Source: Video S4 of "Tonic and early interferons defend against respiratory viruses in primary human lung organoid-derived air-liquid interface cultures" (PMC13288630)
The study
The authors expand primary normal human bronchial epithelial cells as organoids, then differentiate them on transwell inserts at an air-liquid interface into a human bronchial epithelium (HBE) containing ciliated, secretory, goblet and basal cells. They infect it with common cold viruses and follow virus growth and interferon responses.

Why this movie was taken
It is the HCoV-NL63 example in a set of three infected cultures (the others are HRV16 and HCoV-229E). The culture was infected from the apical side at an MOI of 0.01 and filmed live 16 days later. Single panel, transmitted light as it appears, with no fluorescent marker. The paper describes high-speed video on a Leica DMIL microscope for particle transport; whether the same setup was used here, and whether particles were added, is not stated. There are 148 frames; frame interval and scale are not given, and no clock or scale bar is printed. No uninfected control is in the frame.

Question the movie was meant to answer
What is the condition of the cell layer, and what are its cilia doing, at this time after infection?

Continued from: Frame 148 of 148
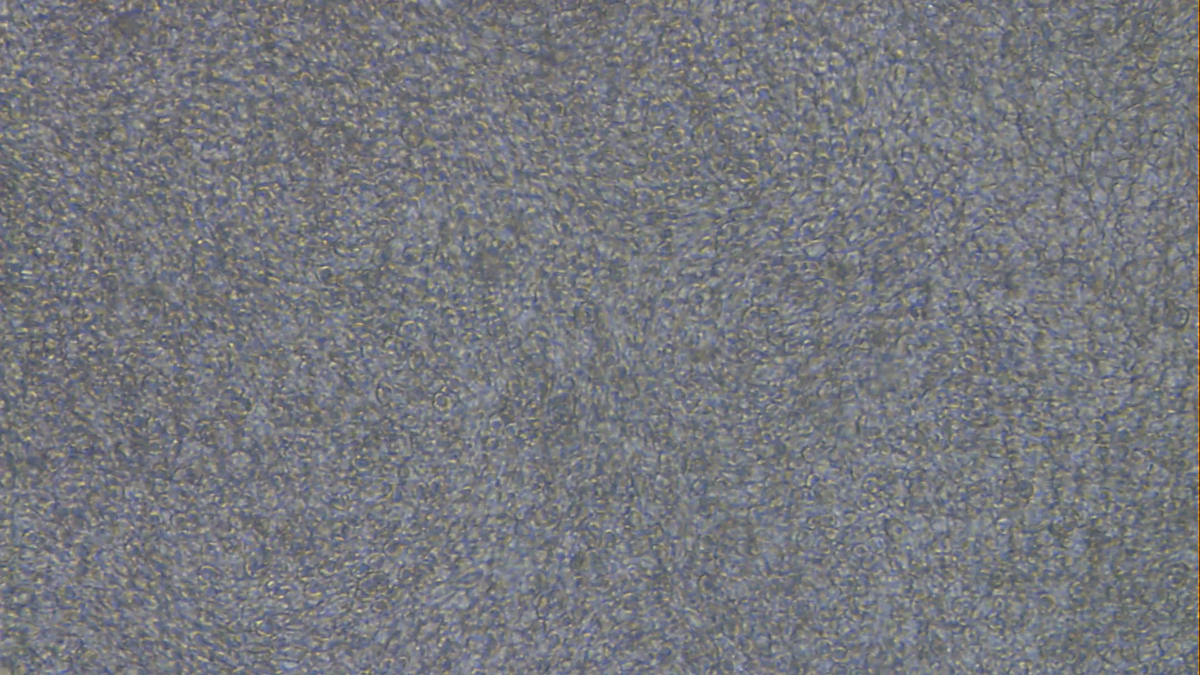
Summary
A bronchial epithelium protects itself with a joined cell sheet, renewed by basal cells, and with motile cilia that carry mucus away. NL63 enters through ACE2 and in human airway cultures was detected only in ciliated cells (PMC7413383), so infection could weaken clearance without opening the sheet.

From frame 1 to frame 148, 16 days after infection, the cells stayed a continuous, tightly packed layer. The same ring-like and pale round cells kept their outlines and neighbours; no cell was seen to bleb, be extruded or migrate.

Cilia beat above this still layer throughout. Small apical spots, each narrower than a cell, brightened and darkened in place: one near the ring-like cell peaked about every three frames from frame 3 to 147, and a slower one elsewhere about every four. The liveliest spots flickered four to six times as strongly as the quietest areas in every stretch. The strongest sites mostly kept the same tempo in both halves of the film (78%, against about 27% by chance). The sheet-wide softening every 15 frames from 16 to 136 follows video encoding, not ciliary activity. The layer could have survived with little killing, or been repaired by basal cells earlier; the movie shows neither process.

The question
The movie answers this in part. The layer is continuous in frames 1 to 148, with no visible gaps or active cell loss. In other work NL63 did not lower the electrical resistance of airway cultures at 96 hours (PMC7413383), but barrier function, infected cells and slow turnover are not shown here.

The cilia are beating, at scattered places over much of the field, with most of the strongest spots cycling once every 2.7 to 3.5 frames and some nearer four. If the film plays in real time at the usual 30 frames per second, which is a guess, that is about 8 to 11 strokes per second, within the normal range, and the whole film lasts about five seconds, too short to see shedding. A faster stroke could also look slower at this sampling. The paper's own film of functional ciliary activity (Video S1) shows the same kind of local rhythm, together with carried particles; here nothing is carried, so transport is untested. Without an uninfected culture, normal and reduced beating cannot be told apart.

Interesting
1. Beating is uneven. Toward one edge of the field larger, sharply bordered angular cells hardly flicker, while smaller cells elsewhere do. They could be non-ciliated or newly repaired cells, ciliated cells that have lost their cilia, or cells with cilia out of focus. The difference is fairly certain, its cause unknown. Refocusing, then staining for acetylated tubulin, FOXJ1, KRT5 and NL63 nucleocapsid, would separate these.

2. Scattered ring-like and pale round cells stay unchanged, and the pale round cell has a quiet side next to a lively rim. It could be a goblet cell among ciliated neighbours, or a swollen infected cell that has not been shed. Their stability is fairly certain, their identity unknown. Staining the same cells for MUC5AC, NL63 nucleocapsid and cleaved caspase-3 would test it.

3. Cilia beat 16 days after a virus that targets ciliated cells was added. The beating cells may have escaped infection, survived it or been made anew from basal cells. The beating is well supported; its history is not. Filming the same field from before infection beside uninfected controls, with beads and lineage or viral labels, would test it.

4. Neighbouring cells or surface grains line up in small patches, with directions that differ between patches, and this texture persists. It could reflect local tissue polarity or crowding during differentiation. Confidence is low, since optics and encoding could contribute. Staining planar polarity proteins and basal bodies would test it.

